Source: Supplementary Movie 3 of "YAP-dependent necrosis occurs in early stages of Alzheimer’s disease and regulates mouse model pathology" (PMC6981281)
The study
The authors use mouse models, human brain tissue and cultured human neurons to examine when and how neurons are affected in Alzheimer's disease. For the cultured neurons, a normal human iPS cell line was genome-edited to carry the APP KM670/671NL (Swedish) familial mutation on one or both alleles, and the cells were differentiated into neurons. The lines therefore share the same genetic background.

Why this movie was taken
It is the homozygous mutant member of a set of three; the companion movies show normal and heterozygous mutant neurons. No treatment is listed for it. Red is ER-Tracker, a live dye staining the endoplasmic reticulum (ER). The grey image under it appears to be transmitted light; the paper does not describe it. Single panel, 31 frames. The live-imaging methods give a ×60 confocal microscope, 37 °C, one image every 30 min for 48 h, but it is not stated that this clip keeps that interval or which part of the recording it covers. No clock or scale bar is visible in the first and last frames.

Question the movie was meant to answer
How do the ER and the shape of homozygous APP-mutant neurons behave over time?

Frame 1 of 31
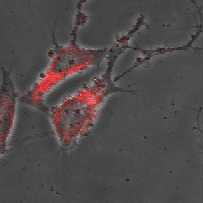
These human neurons carry the Swedish mutation on both APP alleles, and the movie asks whether their ER and shape hold steady. APP is inserted into the membrane at the ER and then moves through the secretory pathway. In other work, the Swedish change makes it a better substrate for β-secretase, which raises Aβ production. The ER also folds proteins and stores calcium, and it normally runs as a continuous network from the nuclear envelope through the soma into the neurites, so swelling or fragmentation would signal failing homeostasis.

At the start the neurons look intact. Two whole somata and part of a third are spread and angular, still anchored by processes, some of which reach neighbouring cells. ER-Tracker fills the cytoplasm around dimmer, probably nuclear, regions and is densest on one side of each complete soma, where ER is likely packed toward the base of a process. The neurites carry only weak, patchy ER signal, strongest at thickenings that could be cargo-filled varicosities or early beading; one frame cannot separate these. The dark strip between the two somata matches the open substrate and is edged by both cells, so it is probably a gap, not a vacuole. No ballooned ER compartment is evident yet.

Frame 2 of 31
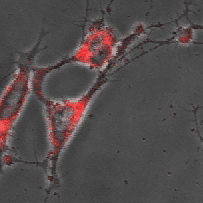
The neurons are actively remodelling and moving their somata while staying connected. The upper cell body has shifted toward the neurite bundle and rounded up, apparently trailing a thin process that ends in an ER-containing foot beside the left-hand neuron. Actomyosin contraction and microtubule-based pulling probably drive this, as in the somal translocation of young neurons. The lower soma has narrowed into a wedge, drawn out along two opposing processes, and the left-hand cell has also shifted.

The space between the two somata has widened with their separation, which supports the earlier reading of a gap rather than a vacuole.

The ER moves with each soma. Its densest part lies at the base of the upper cell's trailing process and the lower cell's ascending one, while the thin connecting strand carries little signal. The upper soma now shows two dim areas divided by ER-Tracker signal; these could be a folded nucleus, or a nucleus and a vacuole. Rounding alone does not establish degeneration, since the cell keeps its processes.

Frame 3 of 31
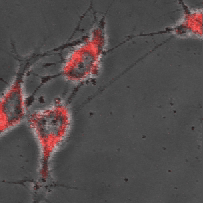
The neurons are rearranging their contacts, and the ER is repositioned as their polarity changes. The upper soma has moved back toward its left-hand neighbours and elongated, so my suggestion of directed translocation was too strong; back-and-forth movement fits better. Its ER now packs along one flank and into a short, tapering process. In the lower neuron, the thick ascending process has given way to thin strands, and the densest ER has moved to the base of the descending process. Microtubule motors probably relocate this ER as processes grow or withdraw.

The ER-containing foot beside the left-hand neuron is gone, leaving thin, beaded strands with little ER signal. This could be normal retraction or early local fragmentation. Another soma has entered beside the neurite bundle.

The upper cell's two dim areas now read as one, favouring a single nucleus. Dark spots there and in the lower nucleus are possibly nucleoli. Somatic ER still shows no clear ballooning.

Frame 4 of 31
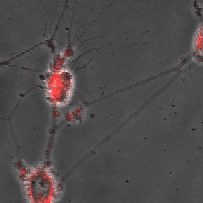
The neurons are travelling and pulling apart, and the upper soma has contracted. Specks on the substrate have barely moved, so the cells themselves migrated. The lower neuron has moved far along the line of its descending process, the side where its ER was packed in the last frame. Its movement therefore looks directed, and back-and-forth movement does not describe it. A long process still links it to the right-hand cell, which supports its identity, and its ER still rings a dim nucleus. The left-hand neuron has probably left the field.

What is probably the same upper neuron is now a compact oval. ER-Tracker fills most of it, and its dim area is squeezed to one flank; actomyosin contraction probably compacted the ER, though rounding also changes the optical section. Fine strands fan out from the side it left, probably retraction fibres or thin branches. Lumps of ER now lie along and beside its lower process, either as varicosities or as pieces being shed. This could be early stress, but continued attachment also fits a migrating cell.

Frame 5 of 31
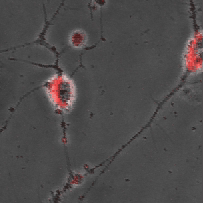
The upper neuron's contraction only partly relaxes, while the network around it is pulled into new lines. Its soma is now a teardrop, with ER packed along one flank beside a reopened, clear nuclear area holding a dark, nucleolus-like spot. The return of an orderly nucleus and ER argues against outright collapse, but the soma has not re-spread to its earlier elongated form and still stands tall enough to carry a bright phase halo. The fan of fine strands has given way to fewer, thicker branches, so some probably retracted or merged.

The right-hand cell has moved into view, its ER still dense. Its two neurites now run together for most of their length and fork only far from the soma, probably zippering through adhesion and tension. The lower soma has left the field, leaving a process with an ER-containing swelling. If this is the earlier lump, it is a mobile neurite ending or varicosity, not shed debris. The upper cell's descending process has thinned between beads, probably stretched.

A small, round, weakly ER-labelled body has appeared, possibly a dying cell or a detached fragment; its origin is not visible.

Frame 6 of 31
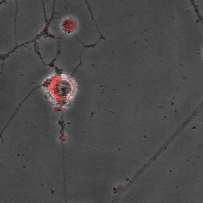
The neurons keep pulling apart while the upper soma holds its place and stretches its connections. The right-hand cell has moved almost out of view, leaving only its bright margin, and the process below it is probably the same neurite displaced with it. That neurite is now straight, broader and paler, with a small ER-containing, growth-cone-like end, so it may have flattened onto the substrate, although a focus change could look similar. The swelling below the upper cell has left the field, and the thread that led to it now runs straight, probably under tension.

The upper soma has rounded slightly, but its ER remains a dense crescent beside a clear nucleus with a dark, nucleolus-like spot. The ER-rich bead on its lower process persists, favouring a stable varicosity over shedding. Its upper branches have reorganised into a loop, and its left process has lost its obvious beads, so that beading was not progressive.

The small round body has moved while keeping its ER signal, making a rounded cell likelier than inert debris; its viability remains unclear.

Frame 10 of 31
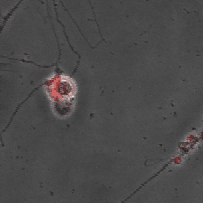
The upper neuron loses its lower process while an ER-poor bulge grows from the same pole, the first plausible sign of ballooning here. The bulge is already a small cap one frame into the interval, with the process still leaving from its tip, so recoil of a broken neurite does not explain its start. It then roughly doubles in length, to about half the soma's width. It holds only sparse ER-Tracker signal, so it could be a dilated ER compartment with diluted dye, a fluid-filled vacuole or a plasma-membrane bleb; the dye alone cannot separate these.

The dense ER crescent and round nucleus stay in place, but ER-Tracker signal over the nucleus climbs from about 13% to 40% of the brightest ER signal. ER may be spreading over the nucleus as the cell rounds, or dye may be redistributing.

Before detaching, the process carried its ER-rich beads away from the soma and swung onto the right-hand neurite. The link then gave way, probably under tension; an ER-rich clump withdrew along that neurite, and one ER-rich fragment was briefly left alone on the substrate. The lower bead was therefore mobile, not the stable varicosity I proposed. The soma's other processes remain, so the loss is local so far. The small round cell elongated at a neurite junction before leaving view, favouring a living, motile cell.

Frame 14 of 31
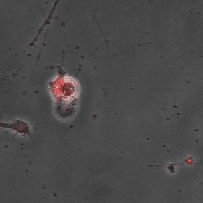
The upper neuron is now losing nearly all its connections. In one abrupt step at the start of the interval, the process on its lower left separates from the soma and the long upper branches break down to short, beaded stubs; the severed piece then disappears. Probably their cytoskeleton failed, though pulling by moving neighbours could have helped.

The soma holds its place, and its ER crescent and nucleus remain recognisable. ER-Tracker signal over the nucleus keeps rising, to about 60% of the brightest ER, so the normal ER-free nuclear zone is being lost. The bulge persists and lengthens only slightly, which argues against a transient bleb; a vacuole, dilated ER or stable membrane swelling remain possible. The whole cell's outline grows by only a few per cent while the denser soma narrows slightly, so this is local ballooning more than general swelling. No nuclear fragmentation or rupture is visible, which fits a necrotic injury better than classical apoptosis. In Huntington's-model neurons dying this way, large vacuoles, at least some traced to enlarged ER, form beside largely normal nuclei (PMC5341362).

A neighbour meanwhile spread a filopodia-bearing process beneath this soma, then withdrew it into a compact end, so motility continues elsewhere. As the right-hand neurite left, one ER-rich and one ER-poor body remained, joined by a thread and still shifting, possibly remnants of severed neurites.

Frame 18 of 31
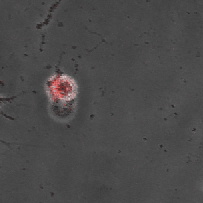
The upper neuron has entered a stalled state with a persistent bulge, while neighbouring neurites keep exploring. Its soma and ER-poor bulge hold nearly the same outline, so the volume change has largely plateaued without visible rupture. A persistent partition from the denser soma still fits a vacuole, dilated ER or a stable membrane swelling. The ER crescent persists, but ER-Tracker signal over the nucleus stays at about 55–75% of the brightest ER in every frame, so the blurred nuclear boundary is a lasting change and not a flicker. ER spreading above or below the nucleus, dye leaking from damaged ER or a change of focal plane within the rounded cell could each explain it. The beaded stubs show no regrowth, so recovery now looks less likely.

Nearby processes alternately spread filopodia, extend and withdraw; one briefly reaches close to this soma's stubs. The neurite above retracts and thickens, leaving a beaded strand, so damage or retraction is not confined to one cell. The paired bodies drew together, both showed ER signal beside an arriving growth cone, then vanished as it withdrew, probably carried by it; my ER-rich/ER-poor distinction was therefore not stable.

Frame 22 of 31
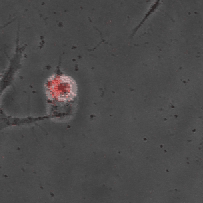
The neuron with the bulge remains stalled while a healthy-looking neighbour actively probes it. The neighbour's soma, with two strongly ER-labelled areas, briefly enters from the left with a broad process, then backs out. A second process then grows in below, spreads filopodia at its tip and extends in one step to the ER-poor bulge, crossing its lower part. Actin-driven protrusion followed by microtubule entry probably powers this advance. Whether the process adheres to the bulge or passes over or under it is unclear; the bulge neither collapses nor visibly moves.

The stalled soma's ER crescent persists and its nuclear area is still a distinct round zone, but that zone is no longer ER-free: its ER-Tracker signal has risen further, to about 85% of the brightest ER. A progressive rise across many frames makes a momentary focus change an unlikely explanation. ER lying above or below the nucleus, or dye redistribution as membranes fail, would both fit. Retained signal and outline argue against gross rupture but do not prove viability. The stubs still do not regrow.

The neurite above has withdrawn from view, leaving a beaded remnant, while another tapered process enters farther right.

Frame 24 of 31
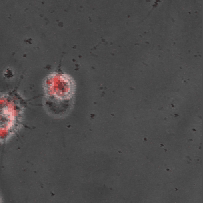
The neighbour moves its soma up beside the neuron with the bulge and exchanges one long probe for several fine ones. The process that crossed the bulge is gone, and a thick process then points past the bulge without crossing it. That process is also lost as the soma advances and rounds, keeping dense ER around a dim, probably nuclear, area. Actin-based filopodia probably now do the exploring: two reach the stalled cell near the junction of soma and bulge. The bulge came through the earlier crossing intact, so any adhesion there was weak or reversible.

As these contacts form, the stalled neuron shifts by about 6–7% of its soma width relative to the substrate specks, mainly toward its own stubs and only slightly sideways toward the neighbour. The far end of its bulge draws back a little more, so the bulge shortens slightly. A pull from the neighbour fits this direction poorly; loose anchorage, slight deflation or tilting of the cell are likelier. Its ER signal is more compact and the nuclear area less distinct. Dark material lines the bulge's outer edge, which fits a fluid-filled compartment but does not identify its membrane.

Farther away, a tapered process branches, then withdraws almost from view.

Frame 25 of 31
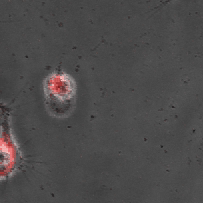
The neighbour breaks off its contact and moves its soma away from the neuron with the bulge, stretching from a rounded shape into a teardrop. Its ER travels with it, still ringing a dim, probably nuclear area and tapering into the base of a thick process left pointing back toward its former position. Motor-driven somal movement with actomyosin contraction probably produces this shape, and fresh filopodia fan from the soma's flank onto open substrate, so exploration has been redirected.

The two filopodial contacts are gone, yet the stalled cell does not follow the neighbour; it creeps only slightly further the other way. Their attachment was therefore weak.

The bulge keeps its outline, but the dark material inside has shifted from its sides toward its far end, suggesting mobile contents in fluid. The soma's ER signal now forms a compact patch in which the nucleus barely stands out, at about 90% of the brightest ER. The neighbour's nuclear area stays dark in the same frame, so neither bleaching nor the display produces this; ER compaction, dye redistribution or a tilted cell could. Its stubs still show no regrowth. Farther away, the tapered process extends back into view.

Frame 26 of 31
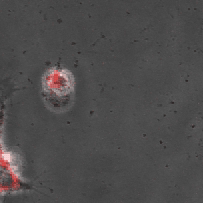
The neighbour keeps moving its soma away from the swollen neuron and turns its exploratory fan into a defined leading process. The filopodia on its flank have given way to one tapered, ER-poor projection with fine threads at its tip, and strongly labelled ER now reaches the projection's base. Microtubules probably entered one favoured protrusion while the other filopodia retracted, which supports my reading of redirected exploration. The trailing process has lengthened and narrowed as the soma advances, yet its far end sends fine branches toward the swollen cell, stopping short of it.

A rounded, ER-poor bulge has appeared on the neighbour's flank beside a dense ER patch. It could be a pressure-driven bleb or thick cytoplasm seen edge-on, and it is too new to equate with the swollen neuron's lasting bulge.

The swollen neuron stays fixed relative to the substrate specks, so it remains anchored. Granules inside its bulge have regrouped, again suggesting mobile contents, while its somatic ER patch is slightly smaller. The distant tapered process has withdrawn again.

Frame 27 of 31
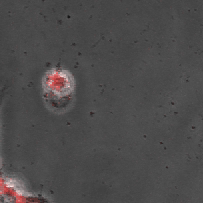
The neighbour extends further in its new direction, moving its soma farther from the neuron with the bulge as ER enters the leading process. That projection was thin and ER-poor; it is now thicker, with ER-Tracker signal extending from the soma into its shaft. This fits microtubules filling it, since ER is commonly drawn out along them by motors and growing tips, but no microtubule marker is present. The trailing process has mostly slipped from view, and its fine branches toward the stalled cell have withdrawn, leaving only faint remnants. The pale bulge on the neighbour's flank persists but follows the soma's contour more closely, favouring thick cytoplasm or a halo at a steep cell edge over a bleb.

The stalled neuron stays anchored, moving no more than the substrate specks, and its bulge has not enlarged. Its somatic ER remains a compact patch, while granules in the bulge have rearranged again, a few overlapping weak ER signal. These could be ER fragments or dye-retaining debris. No stub regrows.

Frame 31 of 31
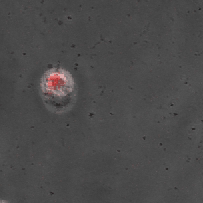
The neighbour abandons the direction it seemed to be taking. Its thick, ER-containing leading process disappears in one step as the soma rounds up with dense ER and short, fine filopodia. The process probably retracted or was absorbed into the advancing soma. The cell then leaves over the next frames, with only its margin in view at the end. ER entry therefore did not ensure that the process would last.

The neuron with the bulge stays in place and isolated, with no regrowth from its stubs. Its bulge remains ER-poor and unruptured, but its far end draws back slightly and the cell's outline shortens a little, so the ballooning is no longer growing and may be deflating or tilting. The compact ER patch persists with no ER-free nuclear area visible, and its total ER-Tracker signal is down modestly. The few ER-labelled granules in the bulge come and go, while darker ones stay gathered toward its far side, possibly settled debris. This long plateau suggests arrested, probably irreversible injury, but retained dye proves neither life nor death. ER ballooning remains possible but unproven, and one cell cannot tie this fate to the APP mutation.

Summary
ER-Tracker shows the ER moving with neuronal somata and packing toward the bases of processes, while the cells remodel and exchange contacts. In frames 1–6 the neurons migrate and pull apart; one soma contracts by frame 4 and by frame 5 again shows a distinct ER crescent and nucleus, but it does not re-spread. From frame 7 this neuron forms an ER-poor bulge at the base of its lower process, which detaches between frames 8 and 9. Between frames 10 and 11 nearly all its other branches break to beaded stubs. Loss of cytoskeletal support and osmotic or membrane failure are plausible causes. ER-Tracker signal over its nucleus rises from about 13% of the brightest ER (frame 6) to 40% (frame 10), 60% (frame 14) and 85% (frame 22). The bulge reaches most of its size by frame 10, plateaus to frame 23, then shortens slightly, with no regrowth or visible rupture, and the ER becomes a compact patch by frame 25. Neighbours keep moving: one contacts this cell around frames 22–24, then leaves. If the 30-minute interval applies, the bulge is visible by 3 h, the branches are lost by 5 h, and the clip ends at 15 h.

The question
The movie answers this partly. It clearly shows shape: one homozygous mutant neuron changes from spread and connected (frame 1) to teardrop-shaped (frame 5), then to an isolated soma with a persistent bulge (frames 11–31). Its ER stays in the soma, loses its nuclear gap and later compacts. The supplement labels this set ER ballooning, but the bulge carries little ER-Tracker, so a dilated ER with diluted dye, a vacuole and a stable membrane swelling all remain possible. Local ballooning without nuclear fragmentation fits necrotic injury better than classical apoptosis, and resembles the vacuoles beside largely normal nuclei described in Huntington's-model neurons (PMC5341362); death is not demonstrated. Among the companion clips, two of normal neurons (Movies 1 and 7) show no such dome in the frames examined, while heterozygous (Movies 2 and 8) and another homozygous clip (Movie 9) do. This is consistent with an APP effect, not limited to homozygotes, but these are few, selected cells.

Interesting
First, the bulge begins at the base of the lower process before that process detaches (frames 7–9). Local cortical weakness or calcium entry there could trigger both. The order is clear here, but in Movie 9 processes fade before a similar dome appears, so it is not fixed; the cause is speculative. Calcium imaging with membrane and actin reporters, followed by laser cutting of processes in healthy cells, would test it.

Second, dark granules regroup inside the bulge while its boundary lasts (frames 25–31). This suggests fluid contents; confidence is moderate. A luminal ER reporter, a plasma-membrane marker and photobleaching would show whether the bulge is continuous with the ER or cytosol.

Third, the ER-free nuclear zone fills in progressively (frames 8–25), while a neighbour in the same field and a normal companion neuron keep dark nuclei. ER may have collapsed over the nucleus, or the dye may be redistributing through damaged membranes; a slow tilt or height change of the rounded cell is not excluded. The rise is well supported, its meaning uncertain. Three-dimensional imaging with a nuclear-envelope marker, a genetically encoded ER protein and a viability dye across all three genotypes would test it.

